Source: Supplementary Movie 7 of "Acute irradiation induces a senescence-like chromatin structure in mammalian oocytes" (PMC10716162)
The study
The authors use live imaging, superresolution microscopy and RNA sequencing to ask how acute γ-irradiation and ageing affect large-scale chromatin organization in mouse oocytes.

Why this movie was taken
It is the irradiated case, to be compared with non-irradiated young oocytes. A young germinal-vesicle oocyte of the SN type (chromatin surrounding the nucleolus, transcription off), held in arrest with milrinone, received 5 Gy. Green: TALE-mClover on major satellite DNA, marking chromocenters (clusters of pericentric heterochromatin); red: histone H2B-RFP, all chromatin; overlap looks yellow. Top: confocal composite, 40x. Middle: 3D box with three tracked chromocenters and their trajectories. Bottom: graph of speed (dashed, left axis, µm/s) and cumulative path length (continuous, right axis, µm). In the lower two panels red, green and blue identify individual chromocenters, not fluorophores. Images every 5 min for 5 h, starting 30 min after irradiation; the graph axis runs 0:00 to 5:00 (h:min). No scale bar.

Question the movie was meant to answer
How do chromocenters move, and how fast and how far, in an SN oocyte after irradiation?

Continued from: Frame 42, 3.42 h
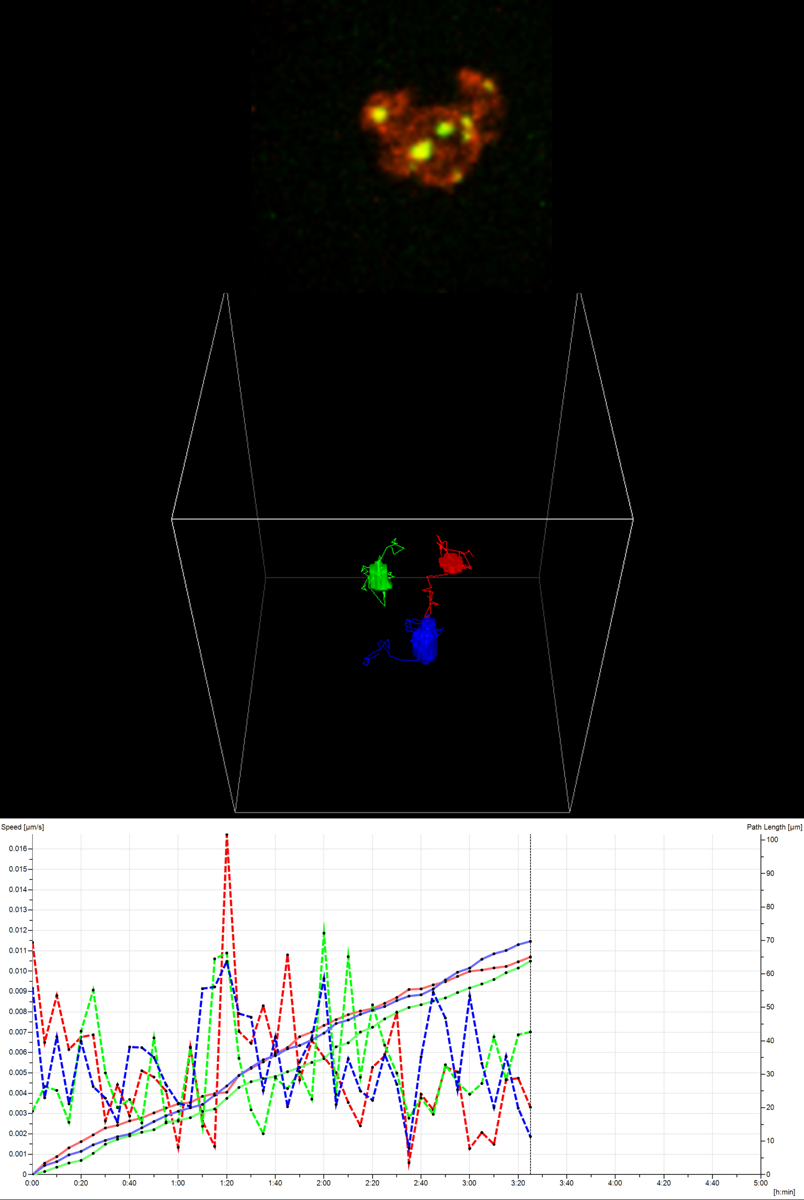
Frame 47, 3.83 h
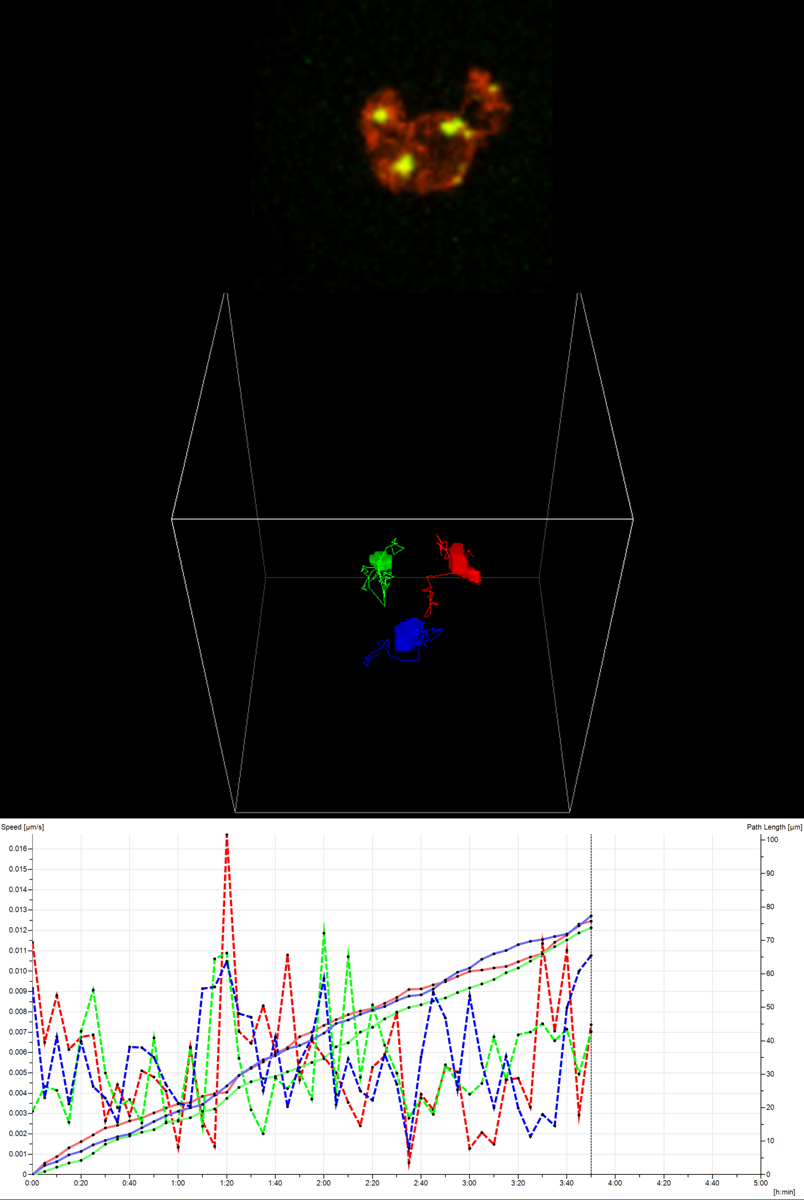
The two rim chromocenters move apart, mostly after 3:40. The lower-rim focus travels toward the nucleolar base on the bulky-lobe side while the upper-rim focus edges toward the thin lobe, nearly doubling their in-plane separation from about 5 to 9 µm. The bulky-lobe focus swings back and forth by about 2 µm and ends almost where it began, so drift or rigid in-plane rotation cannot explain this. H2B now forms a clear ring around a dark nucleolar interior. Because the large foci stay equally bright although their tracks move axially, a tilt that takes the chromatin shell out of the line of view seems likelier than a simple change of focal plane; foci sliding over the surface could add to it.

Blue's timing fits: nearly idle until 3:40, it then covers about 2.5, 3 and 3.2 µm in the steps to 3:55, the first two of which are seen here. Red's burst is not convincing. In the three steps from 3:30 its track covers nearly 9 µm, but the upper-rim focus shifts only about 1.3 µm in plane, while the red body first absorbs the small rim foci beside it, then shrinks to slivers lying over them, then merges again.

Paths reach about 74–77 µm, but red catches up largely through this tracking error, so the apparent convergence is no evidence that the three chromocenters are equally mobile. SN organisation persists.

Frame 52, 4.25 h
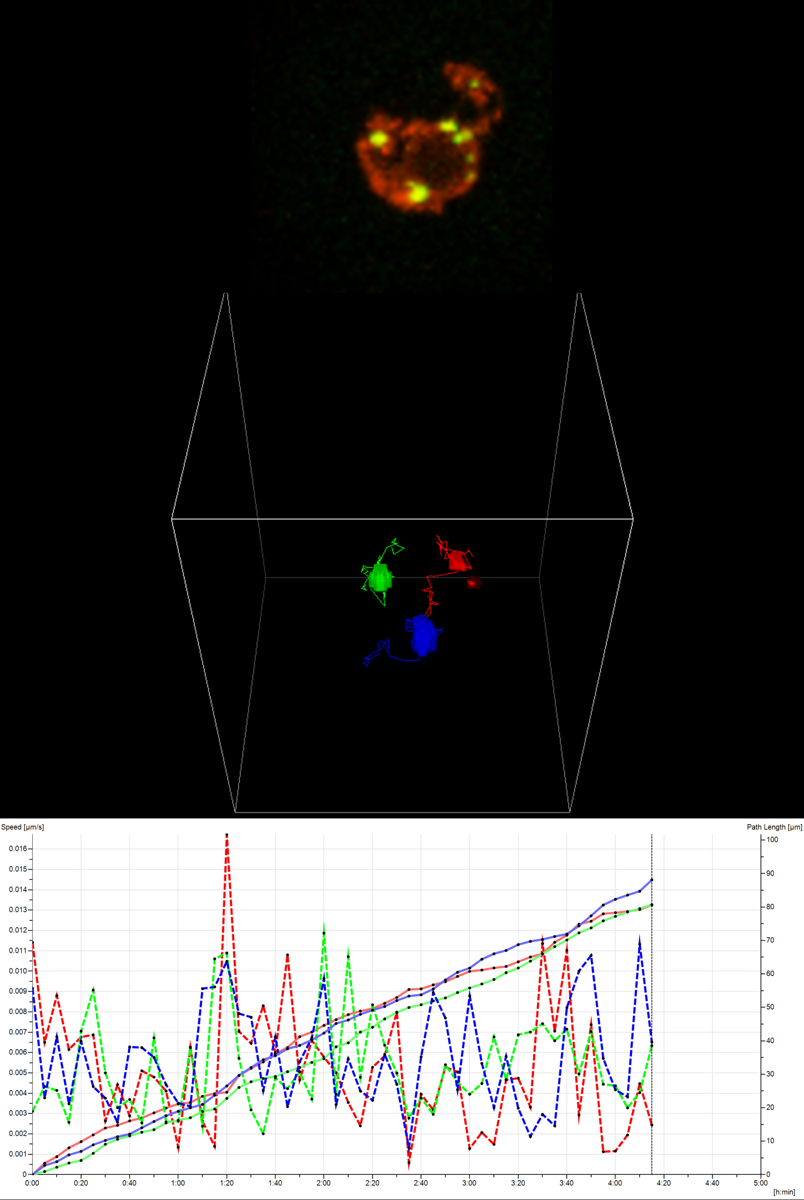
The nucleolus and its chromatin now swing away from a nearly stationary region around the upper-rim chromocenter. The bulky-lobe and lower-rim foci sink in steps, and the H2B-marked base moves with them, while the thin lobe stays extended. Uniform drift cannot explain this. Tilting about the thin-lobe side or elastic stretching would fit, with that side perhaps held by chromatin-envelope contacts, which are not labelled. The H2B ring around a dark nucleolar interior shows that SN organisation persists.

The tracks agree: red covers only about 0.3 µm per step between 3:55 and 4:05, whereas blue makes a 3.4 µm step from 4:10 as the lower-rim focus heads for the base. Blue reaches about 88 µm, against 80–81 for red and green, so the convergence at 3:50 was temporary.

Beside the upper-rim focus, a neighbour appears first joined to it, then separate, and red's segmented body likewise breaks in two. This supports the earlier suspicion that segmentation merged two foci; it need not mean that a chromocenter split.

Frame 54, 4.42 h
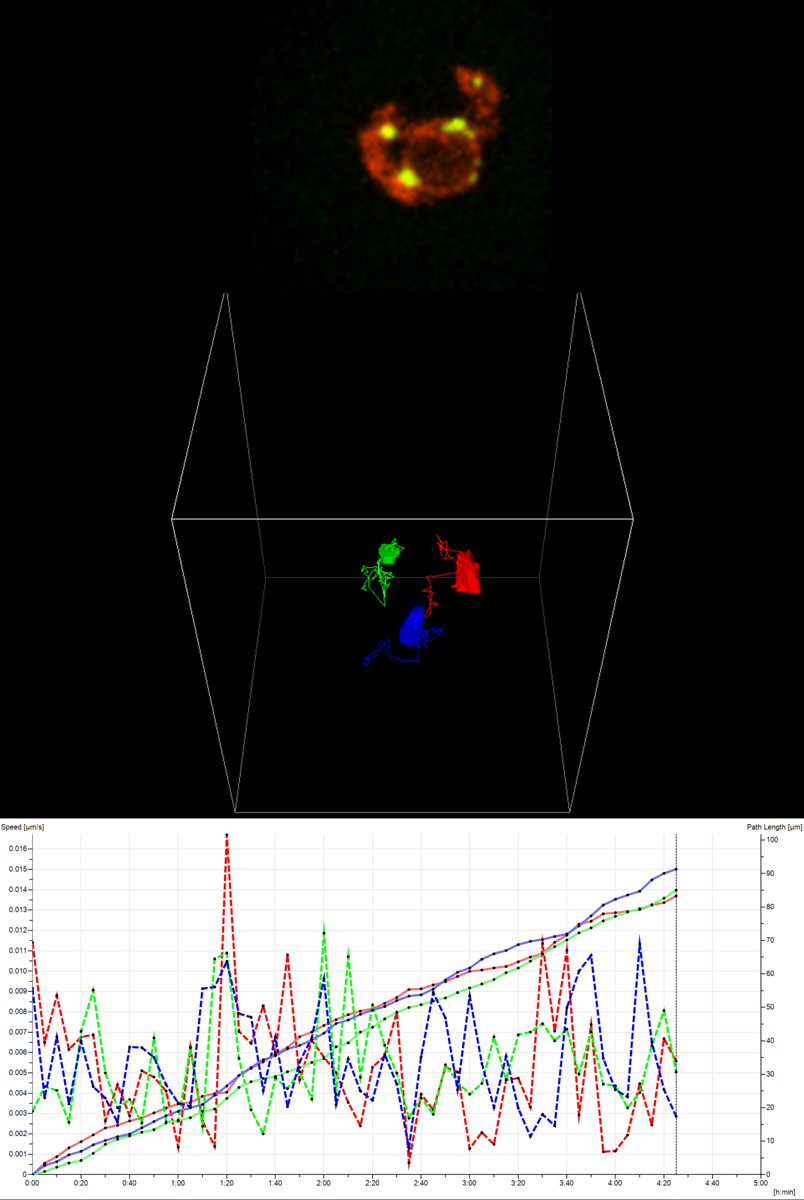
The chromatin-nucleolus unit swings back, undoing much of its last excursion. The lower-rim chromocenter leads, moving about 3 µm off the nucleolar base toward the bulky-lobe side. After 4:20 it continues away from the base while the bulky-lobe focus rises and shifts toward the thin lobe. The H2B-marked base lifts with them, and the upper-rim region, nearly stationary before, now shifts slightly. The lower-rim and bulky-lobe foci end up about a quarter closer in-plane, while their distances to the upper-rim focus barely change. Tilting or elastic recoil of the unit would fit better than rigid in-plane rotation, with local sliding still possible.

Blue covers about 3.2 µm, nearly all of it visible in plane. Green covers about 4.3 µm, but the bulky-lobe focus moves only about 1.8 µm in plane, so most of green's travel is probably axial, as tilting would require. Paths reach about 91 (blue), 85 and 83 µm. Red's rise to 0.0067 µm/s is less certain, because the upper-rim focus and its neighbours blend again and red's segmented body re-merges and enlarges. That reversibility further argues against a real chromocenter split.

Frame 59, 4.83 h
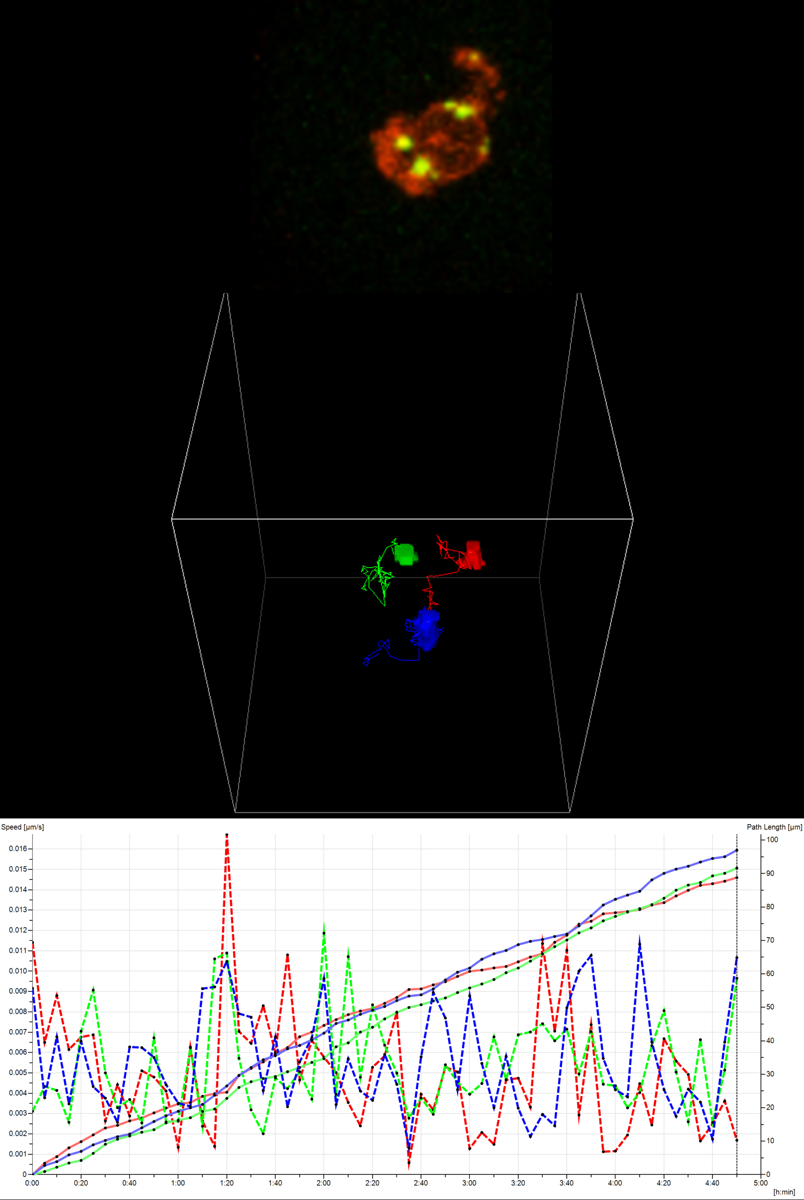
The chromatin-nucleolus unit turns and tilts over these 25 min. The thin lobe extends away from the nucleolus, the base rises on the side away from the bulky lobe, and the bulky-lobe focus sinks while the lower-rim focus climbs. These last two end about 40% closer in-plane (7.8 to 4.7 µm), while their distances to the upper-rim focus change little. Rigid in-plane rotation cannot do that. The bulky lobe also loses its free tip and the cleft between it and the nucleolus narrows, so it is probably folding or tilting over the nucleolus. The last step is mostly shared, with the large foci shifting together.

The upper-rim cluster also rearranges. It first stretches into a chain along the rim, and by 4:50 one small focus stands clear on the bulky-lobe side of the large one, where none was visible at 4:20. A companion may have passed over or behind the large focus, as a rolling surface would carry it, although material drawn out of the large chromocenter cannot be excluded.

Each chromocenter adds only about 5.5–6.5 µm, slightly quieter than before, and paths reach about 97 (blue), 92 (green) and 89 µm (red), with small net displacement by comparison. Blue's and green's closing spikes describe a step not yet seen. SN organisation persists almost 5 h into recording; whether 5 Gy changed this mobility needs the control.

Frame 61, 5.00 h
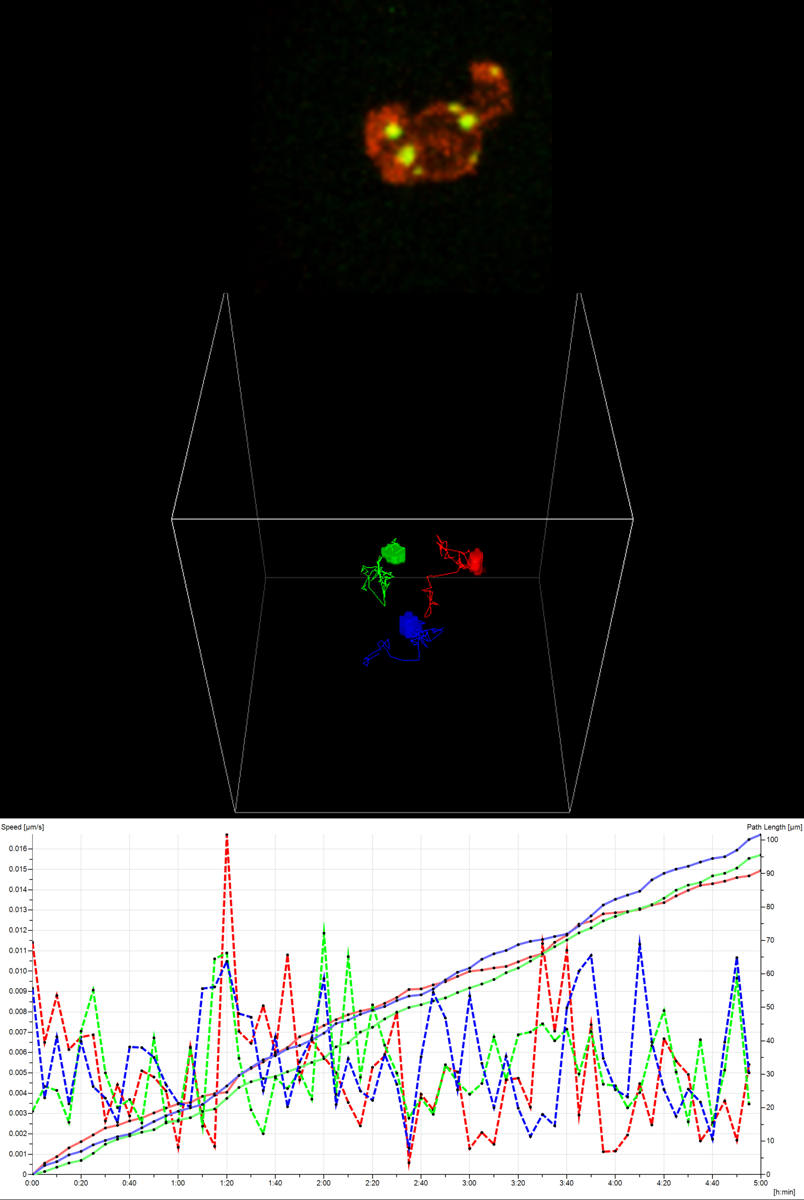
The chromatin-nucleolus unit turns mostly in-plane as recording ends, by roughly 20–25° in 10 min. The bulky-lobe and lower-rim chromocenters swing up while the thin lobe and upper-rim focus swing down on the opposite side, and a small far-rim focus moves toward the base. Distances among the large foci change by no more than about an eighth, so this is the nearest to rigid rotation seen so far, with slight flexing. An outside torque, perhaps from the cytoskeleton, would fit, although neither cytoskeleton nor envelope is labelled.

The upper-rim side first acts as a pivot. From 4:50, blue covers about 3.2 µm and green 2.9, though green's briefly elongated body may distort its step, while red covers only 0.5; red then joins with about 1.6 µm, and the upper-rim focus moves by the same amount.

Final paths are about 102 (blue), 95 (green) and 91 µm (red), averaging 0.005–0.006 µm/s, but red's total includes steps where its track jumped between neighbouring foci. Much of this mobility is carried by the moving, flexing unit, and SN organisation survives throughout. The non-irradiated comparison must show any radiation effect.

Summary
In this milrinone-arrested SN oocyte, chromatin forms an H2B-marked shell around the nucleolus with two protruding lobes. The tracked chromocenters sit in the bulky lobe (green), on the upper nucleolar rim (red) and on the lower rim (blue). Green and blue tracks follow their foci throughout. Red does so except at 1:25–1:45, when it lies on a small neighbouring rim pair, and around 3:35–4:10, when it merges with neighbours.

From 0:00 to 0:40 the foci moved back and forth locally. The lower-rim focus then crossed the nucleolus, and at 1:20–1:25 the whole unit lurched 3–5 µm together. Rocking followed, with a shared near-stop at 2:35–2:40, a close pass of the two rim foci at 3:05 and reversals around 3:10. The rim foci had separated by 3:50. Until 4:15 the unit swung about the upper-rim side, then recoiled, tilted and finally turned 20–25° mostly in-plane.

Chromocenters therefore probably ride on a flexible chromatin-nucleolus unit: about 55–60% of the squared in-plane motion of the three foci is common translation, against about a third expected if they moved independently. An outside driver, perhaps cytoskeletal, is plausible but unlabelled. SN organisation survived throughout.

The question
The movie answers this partly. The chromocenters moved in irregular bursts separated by slow phases, from about 0.0006 to 0.012 µm/s per 5-min step, with one plotted peak of 0.0167. The tracks average 0.005–0.006 µm/s. In 5 h the plotted paths reached about 102 (blue), 95 (green) and 91 µm (red), while net in-plane displacement was only 4–7 µm. Path grew fairly steadily, so mobility did not fade. Red's total is probably some 20 µm too long: its focus covered about 53 µm in plane, against 72 and 78 for the other two. Its 0.0167 peak coincides with a switch to the neighbouring pair, although the upper-rim focus did travel about 5 µm then.

In the non-irradiated SN oocyte of the companion movie, five plotted paths end at about 55–70 µm, averaging 0.003–0.004 µm/s, and the unit keeps its orientation. The irradiated chromocenters shown here thus travelled farther, clearly for blue and green, while red corrected for its jumps would lie near the top of the control range. Switches lengthen paths here and tracking gaps probably shorten some in the control. With one oocyte shown per condition, this suggests a radiation effect without proving it, and much of the difference may be whole-unit motion.

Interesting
1. The chromatin-nucleolus unit rocks, tilts and reverses. In mouse oocytes, actin-based cytoplasmic stirring agitates the nucleus and speeds up nuclear droplets; cytochalasin D slows these and nocodazole speeds them up (PMC9424315). I am fairly sure of the collective motion, unsure of the driver. Label envelope and actin, subtract nuclear motion, and test whether cytochalasin D calms and nocodazole enhances it, with and without irradiation.

2. The upper-rim and thin-lobe side sometimes acted as a pivot (about 3:55–4:15 and 4:50–4:55). Chromatin there might be tethered to the envelope. Confidence is low to moderate, since tilting could make one side look still. Image lamins with the lobe in 3D, then cut the lobe by laser and see whether the pivot disappears.

3. Small foci beside the upper-rim chromocenter join and separate from it repeatedly, and between 4:20 and 4:50 one appears on its other side. Neighbours may touch without fusing, or be carried past by a rolling surface. Confidence is low, because blur or tilt could merge them. Faster superresolution imaging, or photoactivating one focus to check for mixing, would test it.

